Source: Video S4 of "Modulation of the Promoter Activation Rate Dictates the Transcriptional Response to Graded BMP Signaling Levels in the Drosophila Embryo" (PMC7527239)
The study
The authors film transcription of BMP target genes in living early Drosophila embryos and use computational modelling to ask how cells at different positions in the BMP (Dpp) gradient interpret the signal.

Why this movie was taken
It is the extra-signal condition, to be compared with embryos without the transgene. The embryo carries one copy of st2-dpp, which misexpresses dpp under the even-skipped stripe 2 enhancer, and one endogenous ush allele tagged with 24 MS2 loops. Histone-RFP (red) marks nuclei; maternally supplied MCP-GFP (gray) binds the loops, so a bright spot is a site of nascent ush transcription. Left panel appears to be the merge, right panel the MCP-GFP channel alone. Dorsal view, anterior probably left. Maximum intensity projection of confocal sections 1 µm apart (55 µm depth), 40× objective, one frame every 20 s, covering nuclear cycle 14; such recordings run from before this cycle to the onset of gastrulation. No clock or scale bar is visible.

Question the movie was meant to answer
Where and when is ush transcribed when extra Dpp is supplied, and how active are the nuclei?

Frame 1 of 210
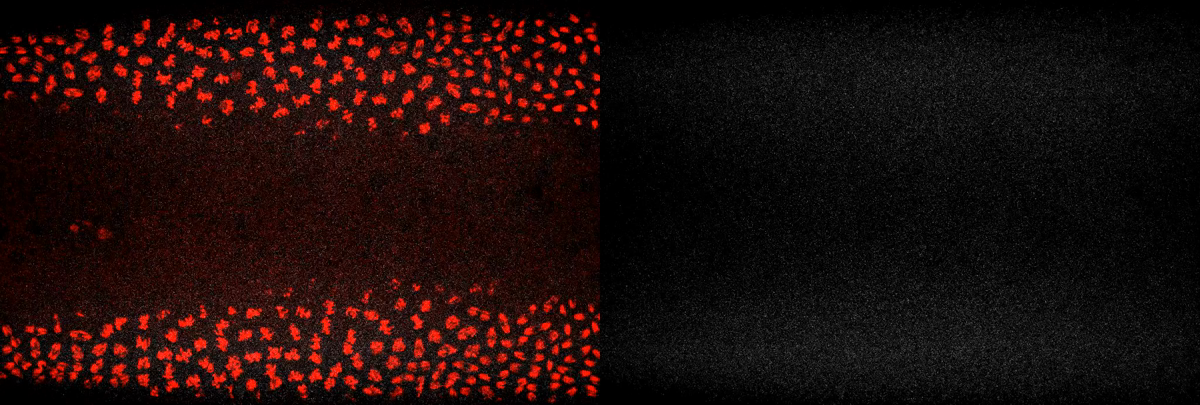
This is a syncytial Drosophila embryo, with nuclei sharing one cytoplasm beneath the surface before membranes enclose them during cycle 14. Dorsal cells make Dpp, and earlier work shows that Sog and Tsg carry BMP ligands toward the dorsal midline, where Tolloid releases them. Receptors then phosphorylate Mad, which enters nuclei with Medea and activates targets such as ush, setting up amnioserosa and other dorsal fates. Here st2-dpp adds a Dpp source across an anterior stripe, testing whether extra ligand widens ush expression, starts it earlier or raises output per nucleus. Only one allele is tagged, so each nucleus should show one MCP-GFP site at most, or paired chromatids at that site after replication.

The nuclei are now in mitosis, most likely the division ending cycle 13: Histone-RFP marks compact, ragged chromosome clumps in the middle of the field rather than round interphase nuclei. Narrow bars, some of them paired, toward both the anterior and the probable posterior end show that mitosis is further along there, as expected for waves that start near the poles and meet in the middle. MCP-GFP is diffuse, with no ush spots, fitting the transcriptional shutdown of condensed chromosomes. The nucleus-poor dorsal strip probably lies outside the imaged depth, so the absence of spots there says nothing about midline ush activity.

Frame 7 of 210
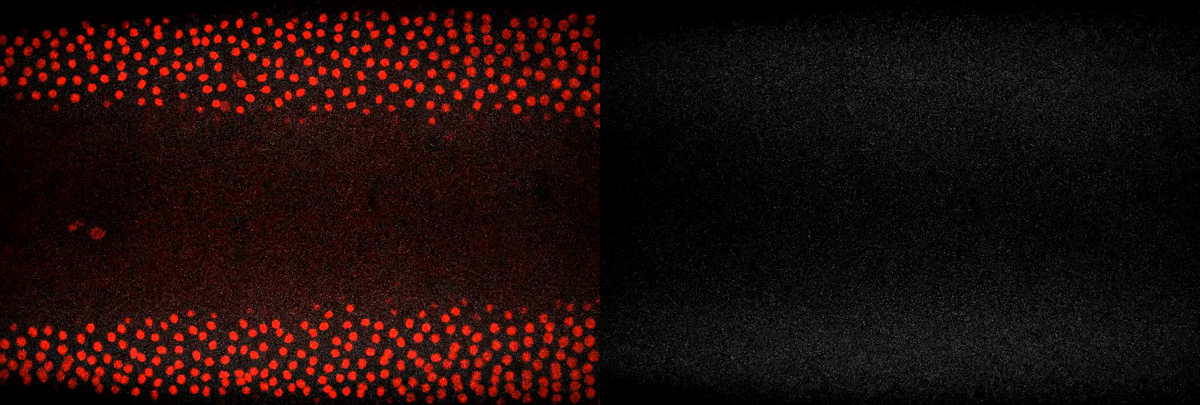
The nuclei have completed mitosis and are entering the next interphase, most likely the long cycle 14. Over about two minutes, the ragged Histone-RFP clumps split in anaphase into paired bars, which then rounded into a denser array of smaller daughter nuclei. Anterior and posterior nuclei separate before those in the middle, so mitosis converges from both ends. The posterior stays furthest ahead: its nuclei are now larger and fainter, as chromatin decondenses and nuclei import protein. Such waves are known to reflect Cdk1 activity spreading through the shared cytoplasm.

No ush spots appear in MCP-GFP, even in the most advanced posterior nuclei. The silence is expected so soon after division: polymerases must re-engage and transcribe the MS2 loops, and ush probably also awaits enough nuclear pMad. It therefore does not yet test the effect of extra Dpp.

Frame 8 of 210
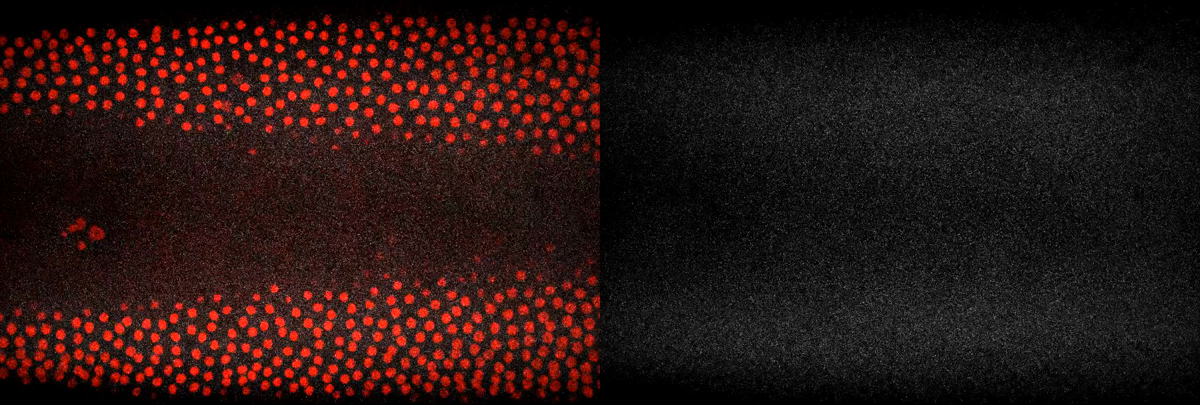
The daughter nuclei are still rebuilding after mitosis. Those already in view are rounder and slightly larger, especially toward the posterior, as expected when chromatin decondenses and import resumes. MCP-GFP remains diffuse, with no ush spots, so transcription from the tagged allele is still undetectable this early in the cycle.

The dorsal gap narrows from both sides within one 20 s interval, as additional rows of round nuclei appear along it and the small anterior patch grows from about two nuclei to five. Division or migration could hardly fill both margins so fast. More likely, these nuclei were already there and came within the imaged depth, because the stack was refocused or the surface settled after mitosis. The dim, small profiles at the new edge fit nuclei only partly captured. This strengthens the earlier reading that the nuclear layer continues across the dorsal midline, where BMP signalling should peak, but that midline is still mostly unsampled.

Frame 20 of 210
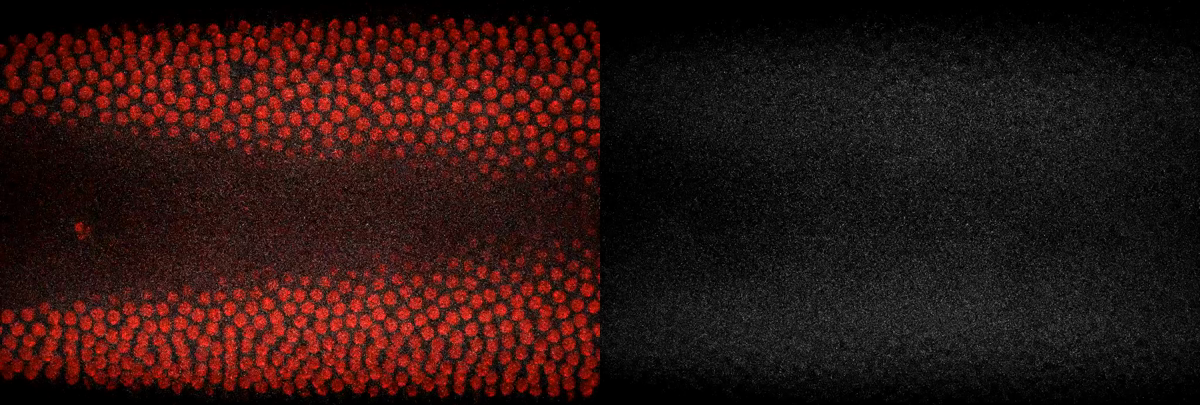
The daughter nuclei are swelling into interphase without dividing again, which supports reading this as early cycle 14. Over four minutes they widen by roughly a fifth to a third, most of it in the first two minutes, and Histone-RFP becomes dimmer and grainier. Chromatin is probably decondensing as nuclei import protein, spreading histone through a larger volume. Anterior nuclei have caught up in size with posterior ones, so the mitotic timing difference is fading.

Still no ush spots appear in MCP-GFP. Nuclei now look competent to transcribe, so the continuing silence more likely reflects activators or pMad that have yet to build up, although newly started transcripts could lie below detection.

The small anterior cluster, made of a ring-shaped and several compact chromatin masses, draws together and dwindles to one ragged remnant while the posterior dorsal margins gain nuclei. It does not swell with its neighbours, so refocusing alone does not explain it. It may be internal yolk nuclei, nuclei discarded from the surface, or polar bodies, the unused meiotic products that lie dorsally near the anterior.

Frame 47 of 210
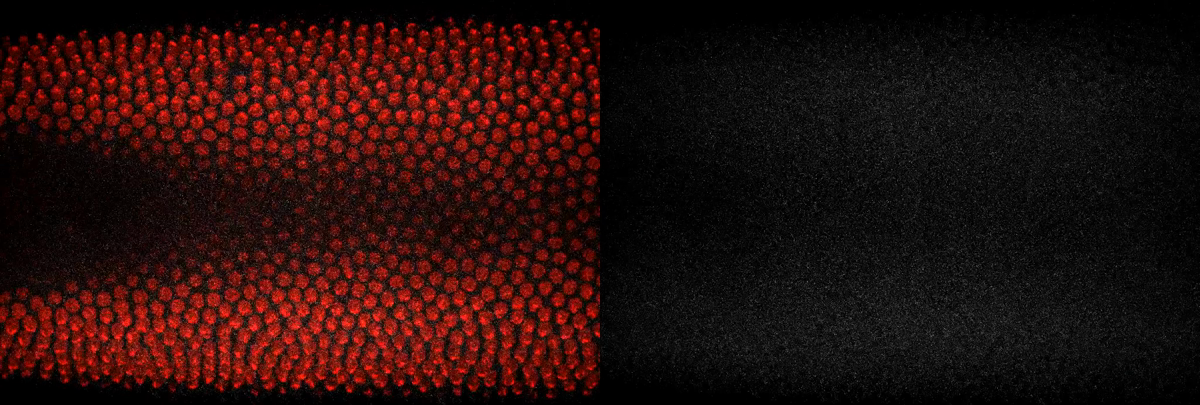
The nuclei remain in interphase, now about 14 minutes into cycle 14, and are probably starting to elongate along the apical-basal axis as cellularisation begins. Over these nine minutes, obliquely viewed lateral nuclei gain bright Histone-RFP patches. These fit pericentric heterochromatin gathering into chromocentres, which other work places apically at this stage.

The dorsal gap closes gradually, from the posterior forward, as dim nuclei appear without dividing. If the stack begins below the dorsal crest, lengthening or inward-shifting nuclei would reach it in this way, although a settling embryo could look the same. The anterior remnant shrinks and fades instead, weakening the idea that it belongs to the surface layer and favouring a yolk or discarded nucleus.

MCP-GFP still shows no ush spots, even among the newly visible posterior midline nuclei, though these are only partly sampled. Extra Dpp has therefore not caused detectable early activation here. The stripe 2 enhancer is probably still refining, and the ligand must be translated, secreted and converted into nuclear pMad.

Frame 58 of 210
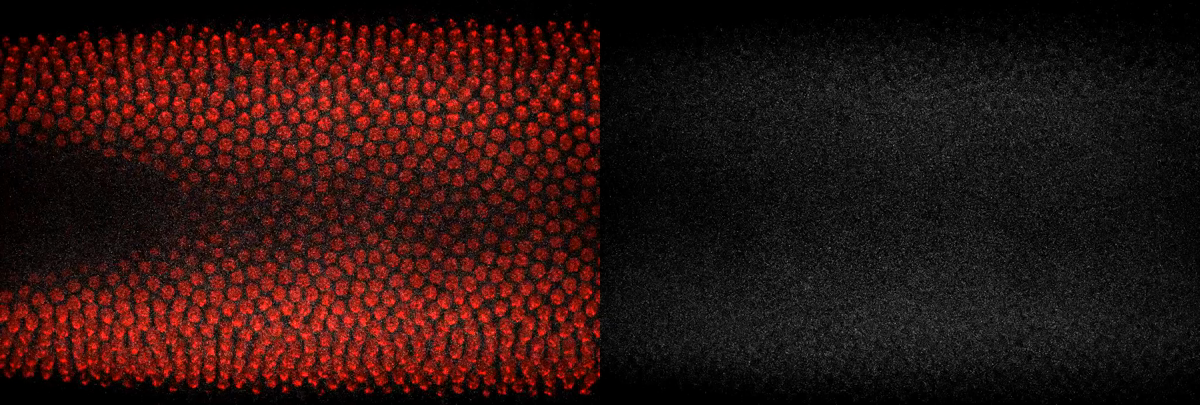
Cycle 14 continues without division, and the tagged ush allele remains undetectably active about 17 minutes after the last mitosis. No discrete MCP-GFP spot persists in any nucleus. The diffuse signal rises across nuclei and cytoplasm alike, and fairly abruptly at the end, so it probably reflects a detection change rather than transcription.

Dim nuclei along the dorsal midline become clearer and larger in profile, and the gap keeps receding anteriorly over nearly four minutes. Neighbours keep their arrangement and none divide, so existing nuclei are more likely coming into the imaged depth. Obliquely viewed lateral nuclei look elongated, supporting continued apical-basal lengthening during cellularisation.

With more of the posterior midline sampled, silence there is now more informative: BMP signalling has probably not reached the level ush needs. The nucleus-poor anterior region, nearest the expected st2-dpp source, remains untested at the midline. Flanking nuclei are well seen and silent, so extra Dpp has not yet triggered detectable ush there.

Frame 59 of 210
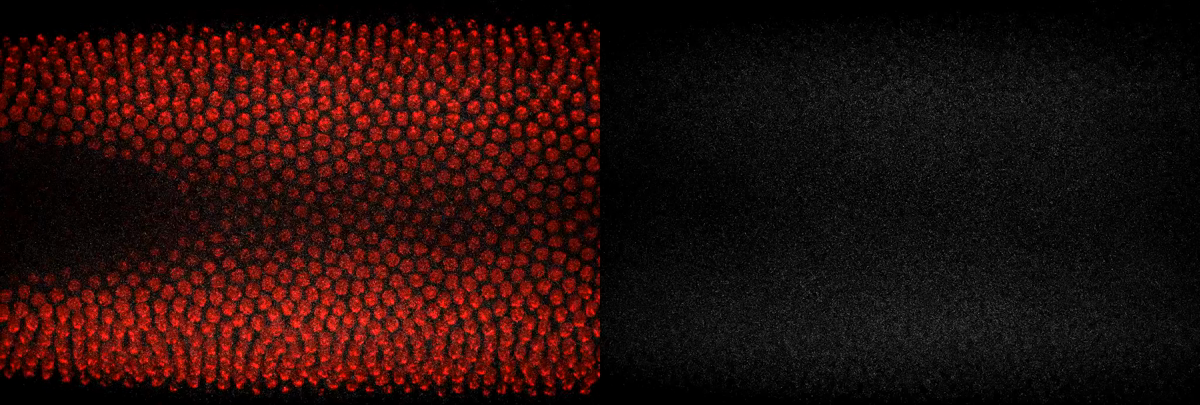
The embryo stays in cycle 14 interphase, with no detectable ush transcription over these 20 s: MCP-GFP shows no discrete spot in any nucleus, including the dim ones along the posterior midline. The diffuse MCP-GFP signal, which had risen abruptly in nuclei and cytoplasm alike, now falls back across the embryo. MCP-GFP protein could hardly be made and lost that fast everywhere, so this supports a detection change rather than a biological one.

Midline nuclei look slightly crisper in Histone-RFP but keep the same neighbours and positions. Much of that is probably the lower background, so this interval adds little evidence that they are lengthening or moving. Roughly 17 minutes after mitosis, the tagged allele is still silent wherever nuclei are well sampled; pMad has probably not yet reached the level ush needs, even with extra Dpp. The anterior midline remains untested.

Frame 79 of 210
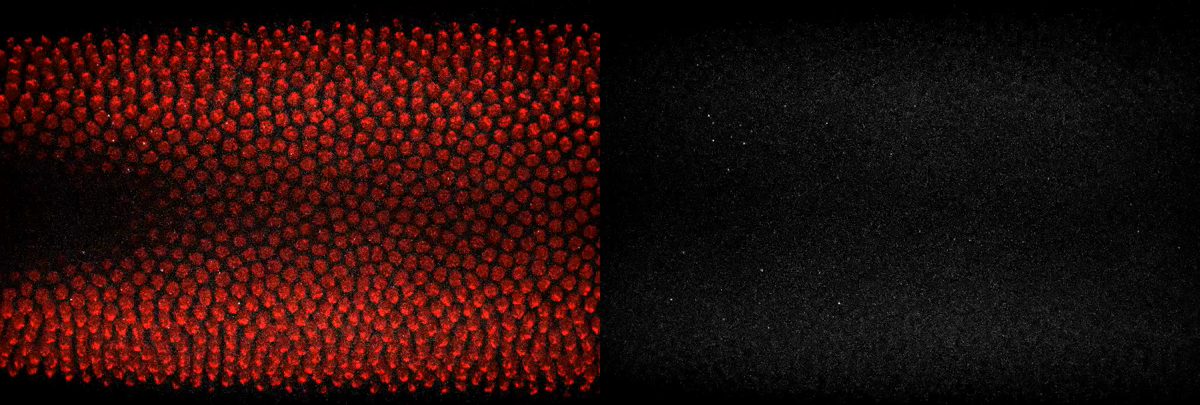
The tagged ush allele is switching on, about 23 minutes after the last mitosis. The first MCP-GFP sites that persist in the same place appear about two minutes before the end of this interval, then increase to roughly 25, mostly one per nucleus. Such scattered firing suggests that each allele starts stochastically as nuclear pMad nears the level ush needs.

Most active nuclei lie in the anterior half, on both sides of the dorsal gap and some several rows from its edge. The well-sampled posterior midline remains almost silent. An anterior start would fit Dpp supplied from stripe 2, but it does not need it: in the paper's embryo without the transgene, the first ush sites also appear anteriorly, about 24 minutes after mitosis. Neither the timing nor the anterior position of onset is therefore evidence for the extra ligand. The more telling feature is that active nuclei already lie far out on both flanks, whereas in that control the clear early sites stay near the midline.

More dim nuclei appear at the receding gap edge without dividing. One spot lies within the gap, perhaps in a nucleus too dim to see, but peak midline output there remains largely unsampled.

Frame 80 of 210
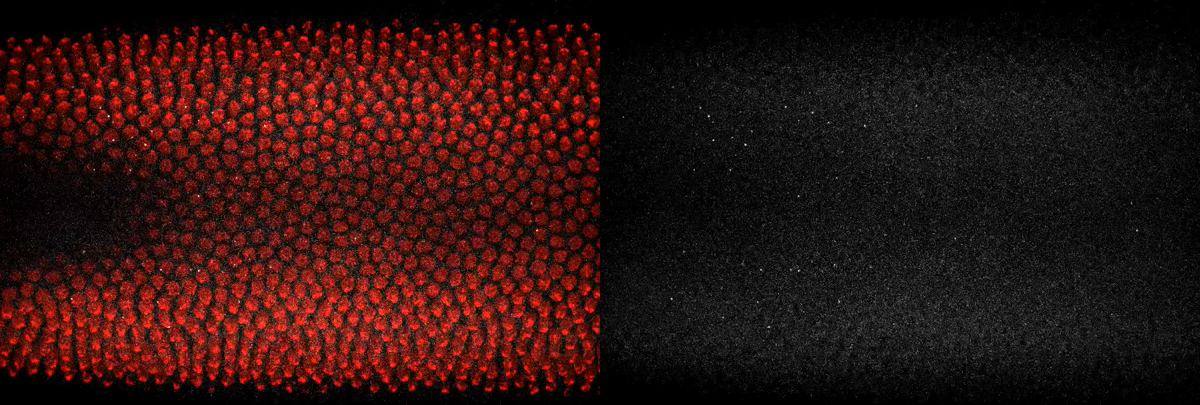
The tagged ush allele stays active in roughly the same number of nuclei over these 20 s. MCP-GFP sites look more numerous and brighter, but the diffuse signal jumps by about half across the whole embryo at the same moment; allowing for that, the count barely changes, from about 27 to 30. The apparent burst of activation is therefore mostly a detection change. About two-thirds of the earlier sites persist in the same nuclei on both flanks, while some of the fainter ones are replaced by others nearby. Neighbouring nuclei start separately rather than as an advancing front, still supporting stochastic starts as pMad approaches the level ush needs.

Most active nuclei remain in the anterior half. A few lie close to the midline just behind the gap, so activity is not confined to its flanks. The posterior midline is still mostly silent, with one clear site there.

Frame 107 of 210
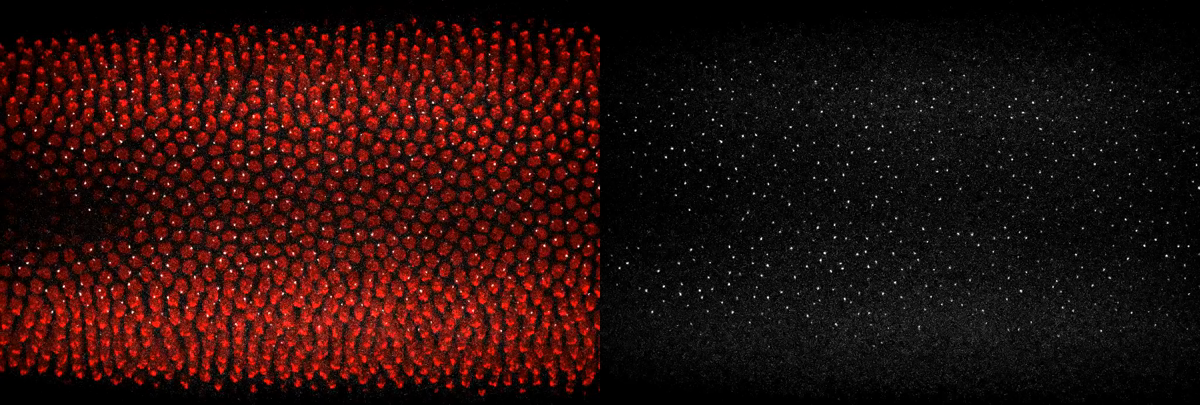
The tagged ush allele is now active across most of the imaged dorsal surface. Over nine minutes MCP-GFP sites rise from about thirty to about 450, usually one per nucleus, as expected for a single tagged allele. Many reappear in the same nuclei and brighten, suggesting sustained transcription with more polymerases loaded as nuclear pMad probably builds.

Activation is uneven. Anterior nuclei fill in first and brightest, on both flanks and many rows from the midline; by the end nearly all well-seen ones there carry a site. Trunk and posterior nuclei follow together a few minutes later and remain sparser. The paper's embryo without the transgene also fills its anterior first, so this lead does not need stripe 2-driven Dpp.

Width is where the embryos differ. Sites soon span a band about 14 nuclei across, against roughly 8 to 11 in that control, depending on how faint a site is counted. A broader domain is what extra Dpp is expected to give, though one embryo of each kind is a thin comparison. The far lateral nuclei stay mostly silent, so the response remains dorsally restricted.

Dim nuclei carrying ush sites now appear within the shrinking anterior gap, supporting the idea that the earlier isolated spot lay in an unseen nucleus and that signalling reaches the midline there.

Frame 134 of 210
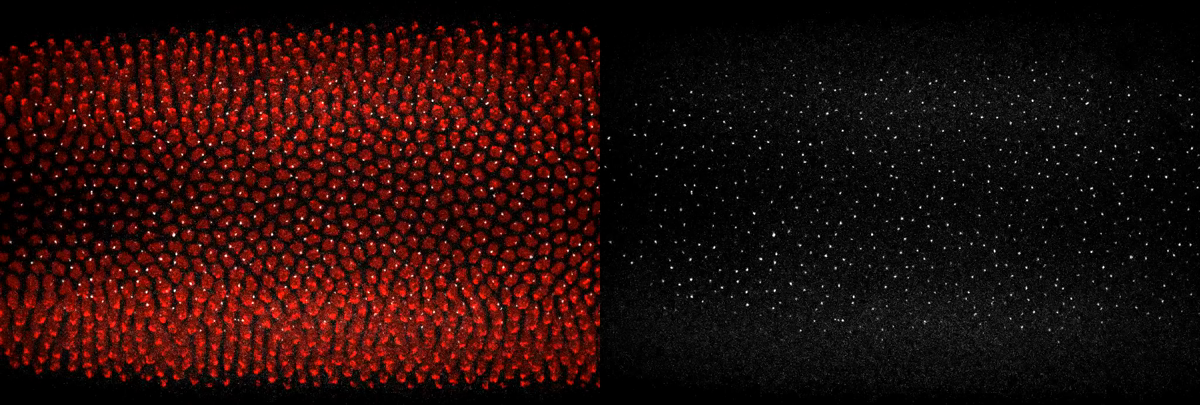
The dorsal ush domain is filling in rather than spreading. Over nine minutes, the lagging trunk and posterior nuclei gain MCP-GFP sites, including along the midline, and the anterior-to-posterior unevenness largely fades. Total sites rise from about 450 to 550, most of the gain coming in the first three or four minutes. Most dorsal nuclei now carry one site, and many sites persist in the same nuclei, so sustained polymerase loading remains likely. The slower nuclei probably reached the required nuclear pMad later, as endogenous BMP signalling concentrated dorsally. The far lateral nuclei remain mostly silent, with no clear outward expansion, so extra Dpp has not removed the domain's limits. The band still spans about 14 nuclei, wider than in the paper's embryo without the transgene.

Dim nuclei now span most of the former anterior gap, many with bright ush sites, making midline activity there much clearer. They keep their arrangement without dividing. About 42 minutes after mitosis, midline nuclei look narrower and more angular, with wider spaces between them, while lateral nuclei form long columns. This fits apical-basal elongation during cellularisation, though the membranes are unlabelled.

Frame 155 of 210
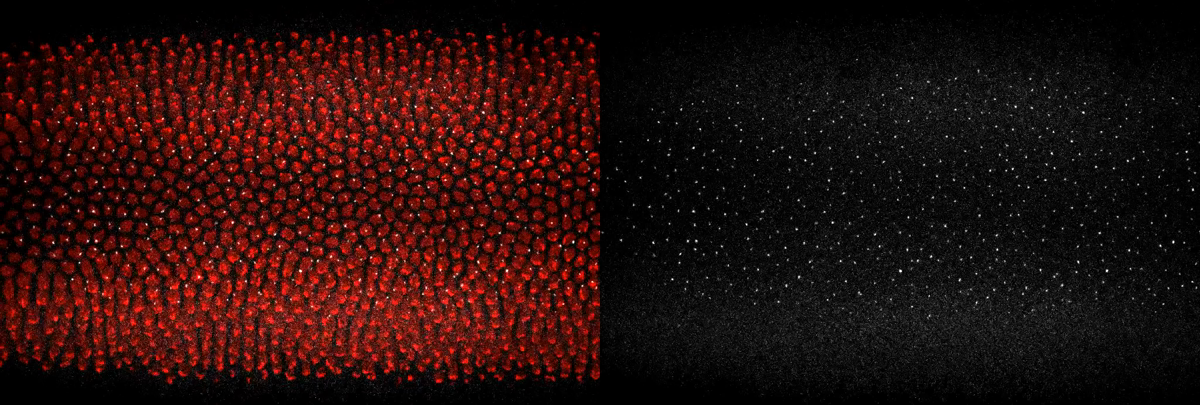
The dorsal ush domain is narrowing from its lateral edges while the midline stays active. Over seven minutes the sites fall from about 550 to 440 and become fainter. The outermost active rows on both flanks lose about half of their sites, and the anterior flanks lose more, whereas roughly four in five midline nuclei keep theirs. Nuclei shift only slightly toward the midline meanwhile, so tissue movement does not account for the loss. The edges are probably losing pMad as BMP signalling sharpens dorsally; in other embryos, live imaging shows that dorsolateral cells receive only a transient BMP signal, gone well before gastrulation [PMC11381920]. Bleaching or poorer detection could add to the general dimming, but it would not by itself pick out the edges, although the flanks have a higher background.

The lateral limits do not expand, so extra Dpp is neither recruiting new rows nor holding the outermost ones.

The anterior midline gap is nearly filled by nuclei that come into view without dividing, many carrying ush sites. About 49 minutes after mitosis, neighbours keep their arrangement and no gastrulation furrow is evident.

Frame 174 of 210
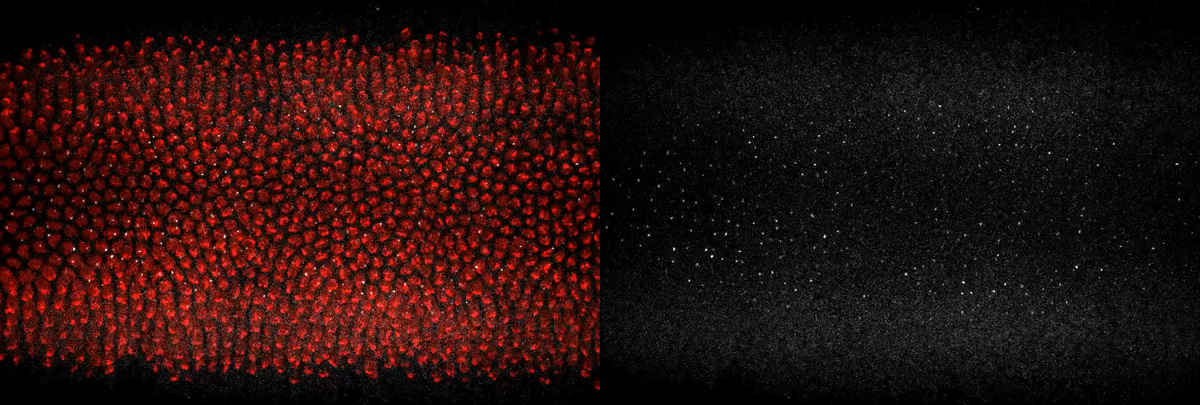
The embryo is shutting down much of its ush transcription. Over about six minutes MCP-GFP sites fall from about 440 to 190, and many nuclei in the trunk and posterior lose theirs. The trunk and posterior midline become especially sparse, although their nuclei remain well seen, while scattered sites persist on both flanks. Anterior nuclei near the midline keep the densest group, with about half still active. Noisier MCP-GFP probably hides weak sites, but the uneven loss argues against bleaching alone.

Prolonged signalling from stripe 2-driven Dpp could hold the anterior group, but the paper's embryo without the transgene shows the same late pattern: anterior sites last and the trunk midline thins before its flanks. Both features are therefore probably intrinsic to ush. Midline loss fits poorly with pMad simply retreating dorsally; those nuclei may be losing another activator or gaining repression, or their sites may be harder to detect at depth.

At about 56 minutes after mitosis the layer begins to deform. A shallow notch opens in the lateral nuclear layer of one anterior flank, probably the start of the cephalic furrow; anterior nuclei shift posteriorly by about one nuclear width, and one flank moves toward the midline by a similar amount, leaving some rows oblique without division.

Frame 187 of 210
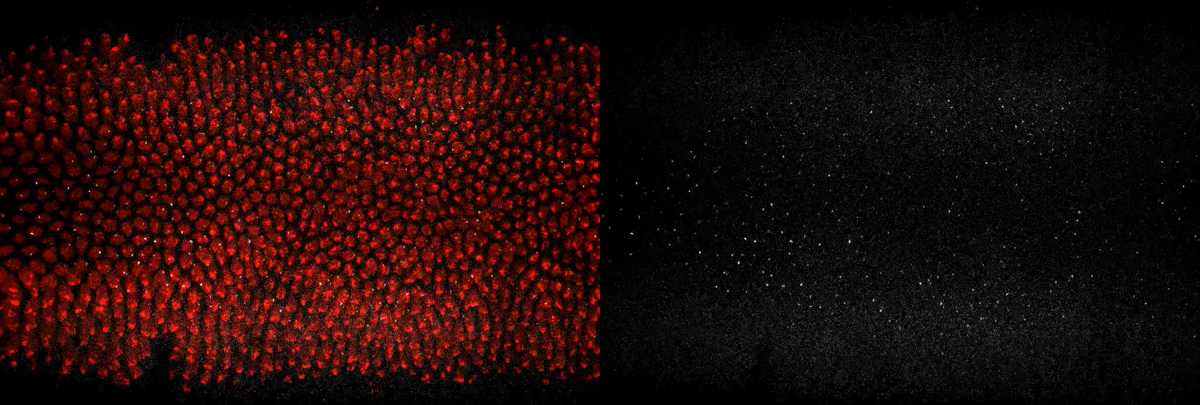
The embryo is entering gastrulation. About an hour after mitosis, the notch in the lateral nuclear layer of one anterior flank deepens, and one appears opposite it late in the interval. Paired lateral notches fit the cephalic furrow, which is known to start on the flanks as cells shorten and move inward. Nuclei already converge along the body axis: those at and ahead of the furrow shift posteriorly by about one and a half nuclear widths over four minutes, and those near the posterior edge shift anteriorly by nearly one.

The fall in ush activity levels off. About 200 MCP-GFP sites remain throughout, few along the trunk midline and scattered on its flanks; diffuse MCP-GFP drops in the last frame, so the dimmer look there is mostly detection. The densest remaining group lies around and just posterior to the furrow's level. In other work the furrow forms where Eve stripe 1 overlaps buttonhead [PMC12527948], so stripe 2 should lie just behind it. That position fits local Dpp from st2-dpp, but the paper's embryo without the transgene also keeps late sites just behind its furrow, so the coincidence does not show that extra Dpp is responsible.

